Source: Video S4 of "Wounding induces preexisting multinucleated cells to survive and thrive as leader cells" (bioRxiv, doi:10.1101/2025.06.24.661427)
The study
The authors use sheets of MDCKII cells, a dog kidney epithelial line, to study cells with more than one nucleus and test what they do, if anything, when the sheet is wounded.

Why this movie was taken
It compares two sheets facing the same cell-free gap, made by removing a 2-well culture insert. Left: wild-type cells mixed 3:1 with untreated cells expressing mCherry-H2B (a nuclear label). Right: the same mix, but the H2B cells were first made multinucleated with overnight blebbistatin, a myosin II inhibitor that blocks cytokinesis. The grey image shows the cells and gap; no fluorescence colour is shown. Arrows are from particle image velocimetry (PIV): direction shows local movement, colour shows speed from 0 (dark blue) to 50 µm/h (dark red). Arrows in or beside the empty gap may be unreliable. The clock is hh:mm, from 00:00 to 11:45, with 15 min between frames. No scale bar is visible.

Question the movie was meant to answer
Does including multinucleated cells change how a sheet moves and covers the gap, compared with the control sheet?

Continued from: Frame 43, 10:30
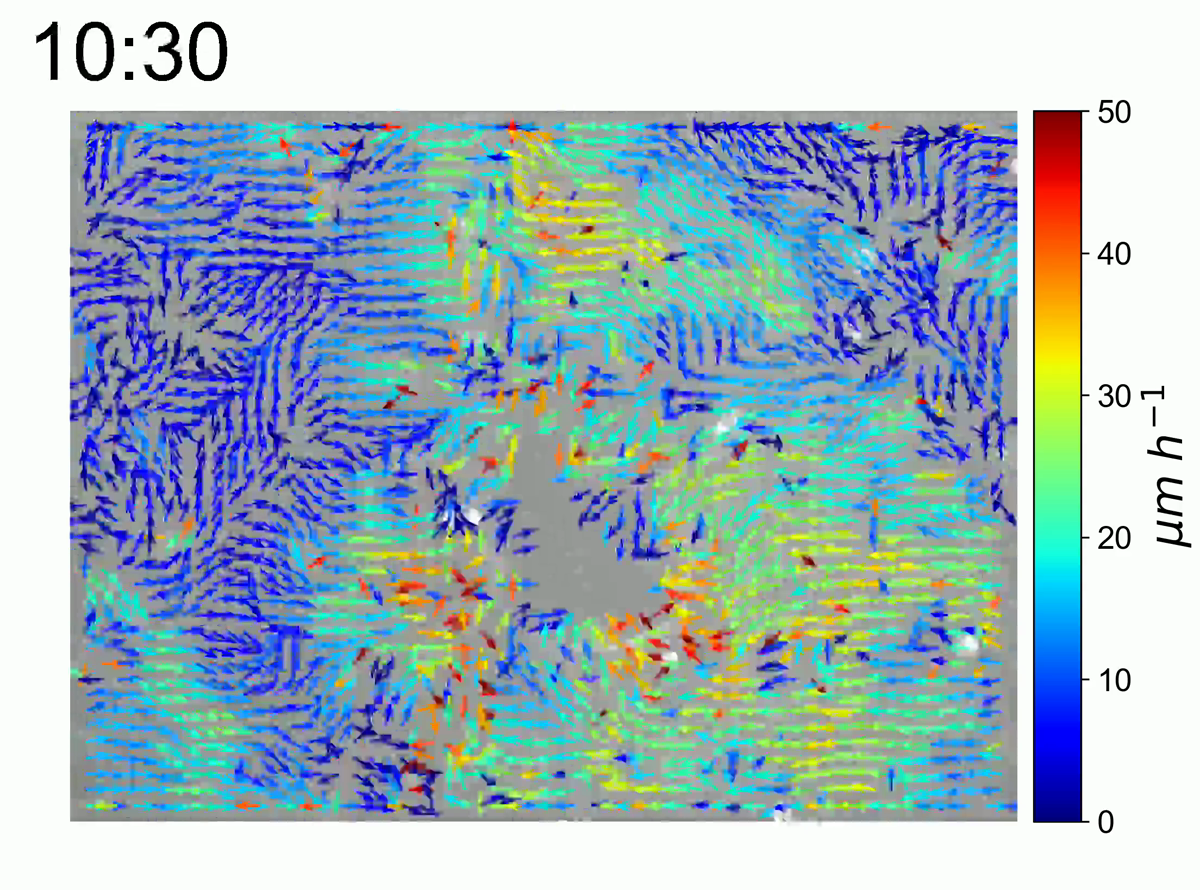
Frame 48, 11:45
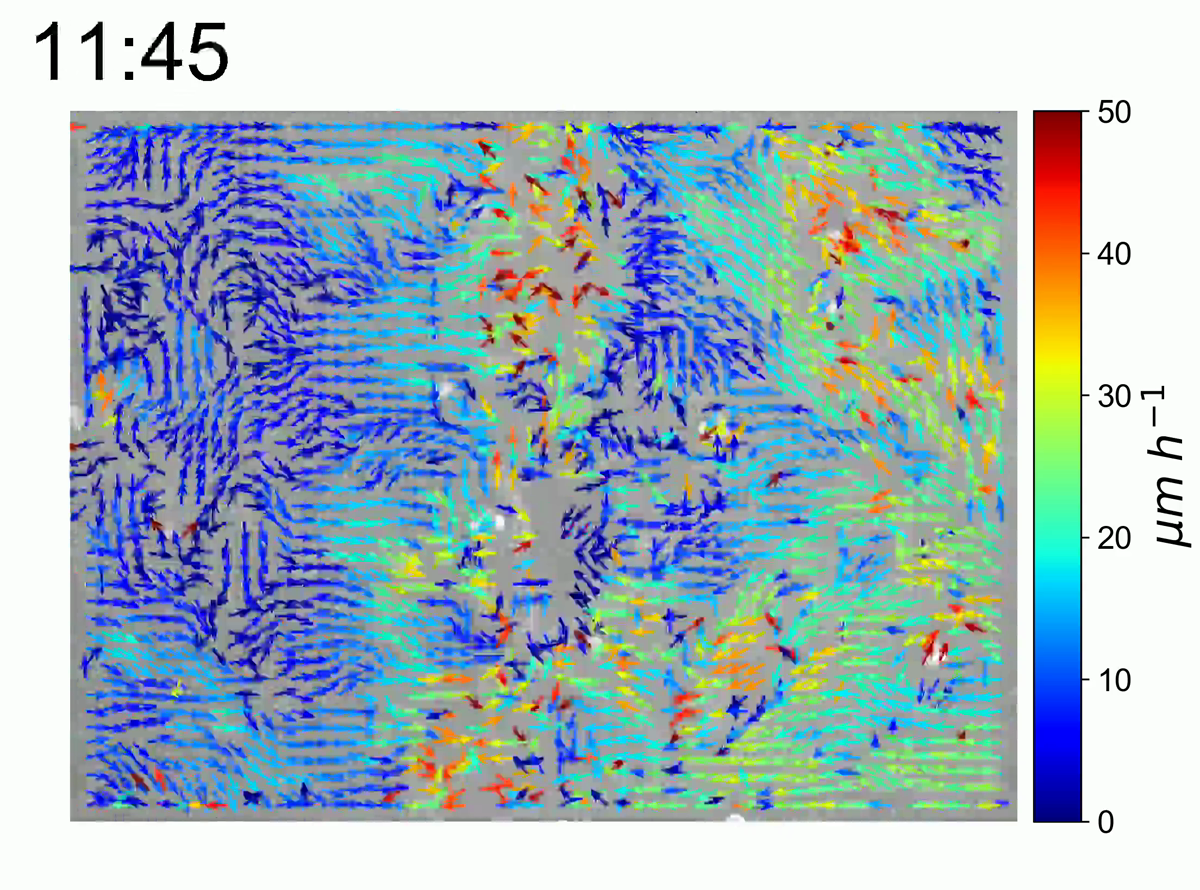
The joined sheets have nearly filled the pocket without quite sealing it by 11:45. The lagging recess has advanced most, leaving a narrow slot. Crawling from the mixed side probably dominates, though cells beside the slot give slow, unreliable vectors.

Behind the upper junction, the mixed sheet brakes at the front while its rear speeds up. Followers at 20-30 µm/h at 10:30 fall to about 10 µm/h near the seam by 11:30, whereas cells many rows back, mostly below 10 µm/h around 10:15-10:30, accelerate to about 25 µm/h by 11:45, obliquely toward the gap. Contact inhibition and crowding probably stop the front first. The late rear acceleration looks more like a delayed relay of the earlier pull; velocity waves that travel back from the front are known in MDCK sheets (PMC5990758). It should add to compression between rear and seam. The lower stream persists at 15-30 µm/h. Scattered fast arrows along the seam are unreliable.

Control cells near the margin sustain a band mostly at 10-20 µm/h, but the interior still swirls slowly.

In this pair, the mixed sheet moved deeper, faster and bridged most of the gap. That fits multinucleated cells promoting collective advance, but without H2B signal, replicates or a control given blebbistatin, cause remains unproven.

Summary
Two coupled MDCKII sheets spread into free space as edge cells advanced and the cells behind aligned with them, probably through lamellipodial traction and force passed across E-cadherin junctions. At 00:00 both margins were mostly straight, with a slight lead at the mix's lower edge, and most cells were slow. By 03:00 the multinucleated mix had oblique streams many rows deep, while most of the control still swirled. The mix formed two fingers from 03:30-04:00, the lower one from that leading stretch. The control answered later with one broad advance; its front rows peaked near 20 µm/h around 06:00 and slowed to about 12 by 07:30, while deeper rows still headed gapward. The mix's flow kept strengthening to a median near 20 µm/h by 08:30, spread rearward, and its fingers crossed well over half the original gap. They joined the control margin between about 09:00 and 10:15, enclosing a pocket that narrowed to a slot by 11:45. By 09:00 the control margin had crossed roughly a third of the gap, ahead of the mix's lagging recess. The final slot lies near the original midline.

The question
Partly. In this pair, the multinucleated mix coordinated earlier, moved faster for longer and led coverage through fingers. The clearest frames are 03:00 (earlier deep flow), 07:30 and 09:00 (fast mixed sheet, slower control). The 06:00 frame tempers this, because the control's median speed then slightly exceeded the mix's (about 13 against 11 µm/h), with a broader front. Coverage differed less than speed, since the mix's recess lagged until late. After contact the sheets are no longer independent. Opposing flows rule out drift as the whole explanation from about 03:30, but some of the earlier difference may be drift. The movie cannot assign cause: multinucleated cells are unmarked, there is one pair, and density or residual blebbistatin effects could contribute. In fly wounds, syncytia formed by cell fusion do outpace mononucleate neighbours (PMC13597085), so a causal role is plausible.

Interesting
1. The control's front speed was a pulse (06:00, down by 07:30), whereas the mix's fast flow persisted at about 20 µm/h from 08:30 to the end. Multinucleated cells might sustain traction or shared polarity. The speed contrast is clear, the cause a guess. Test it with replicate velocity-correlation maps, ERK reporters and drug-exposed mononucleate controls.

2. The mix advanced through fingers while cells beside the recess turned toward them (07:30). Fingers may draw followers from neighbouring edge, gaining local reach at the cost of even closure. I am fairly sure of the pattern, less of the mechanism; chance or the uneven starting edge could place two fingers. In MDCKII sheets, followers can pull on future leaders (PMC6110746), and in the paper's Video S3 a labelled cell behind a wound edge spreads a broad protrusion onto bare substrate, so multinucleated cells could act from behind the tip. Image H2B to see where they sit, then ablate them and use traction microscopy.

3. After junction, cells near the upper seam slowed to about 10 µm/h while cells many rows back sped up from below 10 to about 25 µm/h (10:30-11:45). A delayed velocity wave may still be travelling rearward after the front has stopped, compressing the rows between. I am confident of the rear acceleration, less of the seam, where vectors are unreliable. Track nuclei and density beyond 11:45, with E-cadherin or YAP reporters.

